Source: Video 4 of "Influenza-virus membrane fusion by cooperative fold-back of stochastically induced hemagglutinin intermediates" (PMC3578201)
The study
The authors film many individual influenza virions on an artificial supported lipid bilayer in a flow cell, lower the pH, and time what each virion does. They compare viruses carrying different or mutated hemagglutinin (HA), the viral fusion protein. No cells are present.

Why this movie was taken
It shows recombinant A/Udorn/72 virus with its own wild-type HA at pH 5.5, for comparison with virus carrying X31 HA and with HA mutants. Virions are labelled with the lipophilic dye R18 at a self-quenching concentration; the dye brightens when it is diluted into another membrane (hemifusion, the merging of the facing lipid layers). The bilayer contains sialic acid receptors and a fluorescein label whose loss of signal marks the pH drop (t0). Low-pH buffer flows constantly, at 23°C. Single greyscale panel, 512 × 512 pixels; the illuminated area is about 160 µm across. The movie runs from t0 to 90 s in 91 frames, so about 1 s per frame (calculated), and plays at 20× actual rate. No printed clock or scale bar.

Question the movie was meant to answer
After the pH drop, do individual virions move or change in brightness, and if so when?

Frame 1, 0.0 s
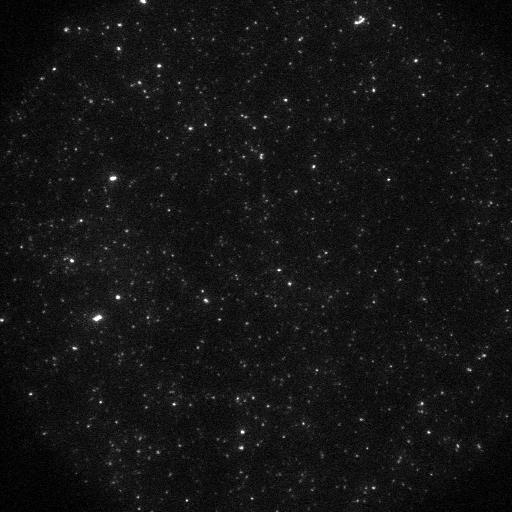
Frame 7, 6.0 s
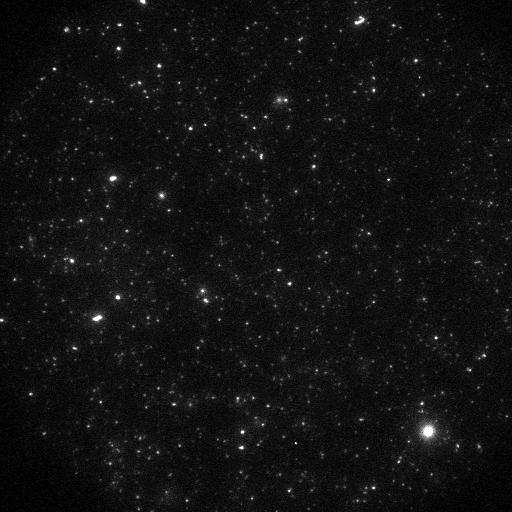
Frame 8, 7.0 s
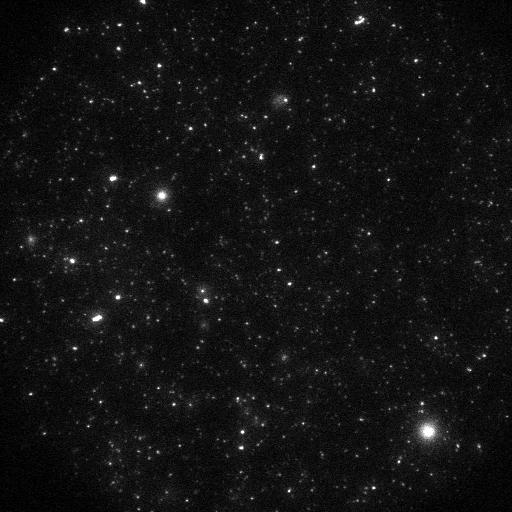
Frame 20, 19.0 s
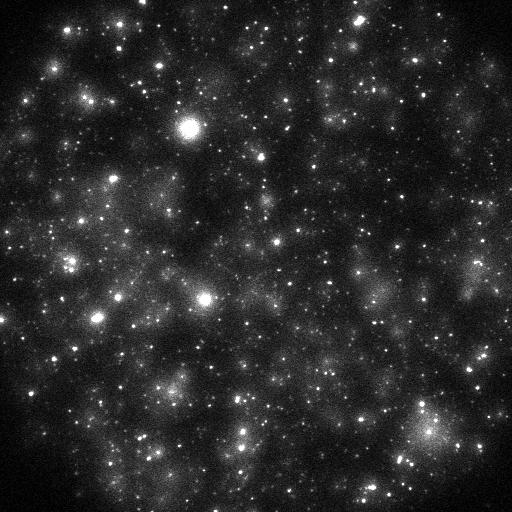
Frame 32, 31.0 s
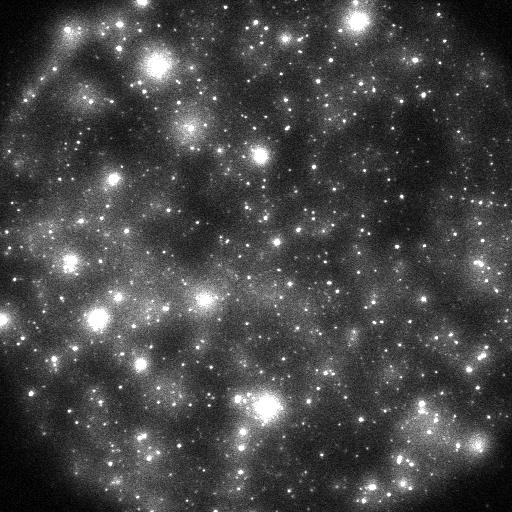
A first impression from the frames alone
Variable waiting but uniformly quick release: a lag, a burst at about 10-40 s, then a long tail. Seen: no clear flare until about 4 s, many at 10-40 s, few but continuing at 86-88 s, while late virions brighten and disperse about as fast as early ones. The fluorescein haze falls within 1-2 s, so acid delivery probably does not explain the lag. Established: a sum of several rate-limiting steps gives a rise before the decay. Inference: the variable step is gathering several neighbouring productive HAs, and the final fold-back and lipid mixing are fast. The long tail could instead mean virions with different HA numbers or contact areas.

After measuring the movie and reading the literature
Flu particles wait differently; many then release quickly
After acid arrives, individual flu virus particles wait about 5 to 90 seconds before brightening; about half then fade within seconds however long they waited but about a third stay bright, and the waiting pattern is one the paper itself plots and explains.

What failed comes first. The reader said late and early virions release about equally quickly. That holds only for brightenings that fade. Of 309 events, 170 lost half their height within 8 s, 28 took longer, and 111 stayed bright as far as they could be followed. The stay-bright events are mostly early, so without selection early events last longer, not the same. Nor can this movie test the mechanism: it shows dye from one virus at one pH.

What holds is the waiting. Particles resting on the artificial membrane do not respond to acid at once. The fluorescein haze that reports pH is nearly gone within three seconds, in 16 of 16 tiles. Yet 1 of 309 events came before 5 s, 144 came at 10-20 s, and 23 came after 60 s, of which about 7 would be false. Neither position nor local acid arrival significantly predicted the time, so acid delivery is not the clock.

A single random step would put most events at the start, and that model fails. A gamma fit gives N = 2.26 and k = 0.092 per second, close to the authors' plotted values for the same virus and pH, about 2.4 and 0.091. The lag finding is therefore a re-reading of a published histogram.

Among the fading flares the half-life is near 1.7 s whether the wait was 8 s or 80 s. With 1 s frames this is close to the limit, and it reports dye spread as well as fold-back. The persistent ones may be dye held in poorly connected membrane, or spots with several particles; one dye cannot tell.

Gathering neighbouring HAs, then fast fold-back, is the paper's own conclusion, supported by mutants that alter fusion-peptide release and by a contact-patch simulation. My version of that model with every HA active is too narrow for these times; a small or mostly inactive patch, or mixed sizes, is not rejected. The 2015 reanalysis of the authors' data already concluded that more than half of HAs are unproductive.

One loose end: initially brighter spots brighten earlier in 3 of 3 movies tested, weakly once the brightest third is dropped. Larger contact areas or simple aggregates could explain it, and the authors argue against length dependence for X31.

The lag repeats in 3 of 4 other acid movies; Video 1 could not be timed, and neutral-pH Video 9 shows no burst. In Video 5 a single gamma is adequate, so the mixture shape is claimed for this movie only. Verdict: the lag is real and already published; the uniform release needs correcting.

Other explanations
Uneven acid arrival: fluorescein loss is complete in about 3 s in 16 of 16 tiles and uncorrelated with event time; 0.03.
Single exponential from t0: rejected by 79 AIC units; under 0.02.
Single homogeneous gamma or fully active patch as the complete account: gives the lag, misses this tail; 0.1.
Differing HA number or contact area: for, initially brighter spots brighten earlier in 3 of 3 movies tested (Videos 4, 5, 8: rho -0.38, -0.21, -0.30; without the brightest third -0.21, -0.12 with p 0.06, -0.16). Against: aggregates, dye load and false late hits could do this; the authors used shorter-virion fractions and Figure 2 shows no visible correlation of arrest and hemifusion lags (X31, n = 380). As a contributor, 0.45.
Detection artefact makes the tail: about 7 of 23 events after 60 s are expected false; missed late flares would hide tail, not create it; 0.1.
Persistent brightenings are not ordinary virion hemifusion (dye uptake by fixed remnants, restricted spread, several virions per spot): unresolved, no test available with one dye. Their surroundings brighten by 21 grey levels against 16 at reference spots, while decaying flares give 32 against 15, so they spread less dye. The tail remains with decaying flares only (N 2.09, 21% after 40 s).

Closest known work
Nearest: PMC3578201 (source, opened): same lag histograms, gamma fits, patch model, pH series and HA mutants. Left over: duration against waiting, and the transient/persistent split, neither of which is a mechanism.
PMC4755761 (2015, passages opened): reanalyses these data with patch size, trigger rate, cooperating number and unproductive HA fraction; concludes more than half of HAs are unproductive. Nearly the check the first reader proposed.
PMC3150058 (2009 method, passages opened): single-particle hemifusion lag times, expanding dye clouds, pH drop timed by fluorescein; no patch model in the passages read.
PMC5067655 (2016, passages opened): R18 hemifusion lag times with cumulative gamma fits, X-31 and pseudovirions; N read as rate-limiting steps.
Floyd et al. 2008 and Otterstrom et al. 2014 seen only as cited.

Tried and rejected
Uniform release: not supported without selecting decayers. Lengthening of release with waiting: not found; the trend is opposite. Spatial spreading of fusion: pairs within 2 s, 25% against 14% at 3-10 px (p 0.09, 24 pairs), p 0.86 at 10-20 px, p 0.05 at 20-40 px; inconsistent with distance and uncorrected for five tests. Acid front: no correlation. Single exponential: rejected. Single gamma: rejected as a full account here, but not in Video 5. Two-population patch mixtures: no better than a small or mostly inactive patch. Video 1 timing from t0: unusable with fixed spots.

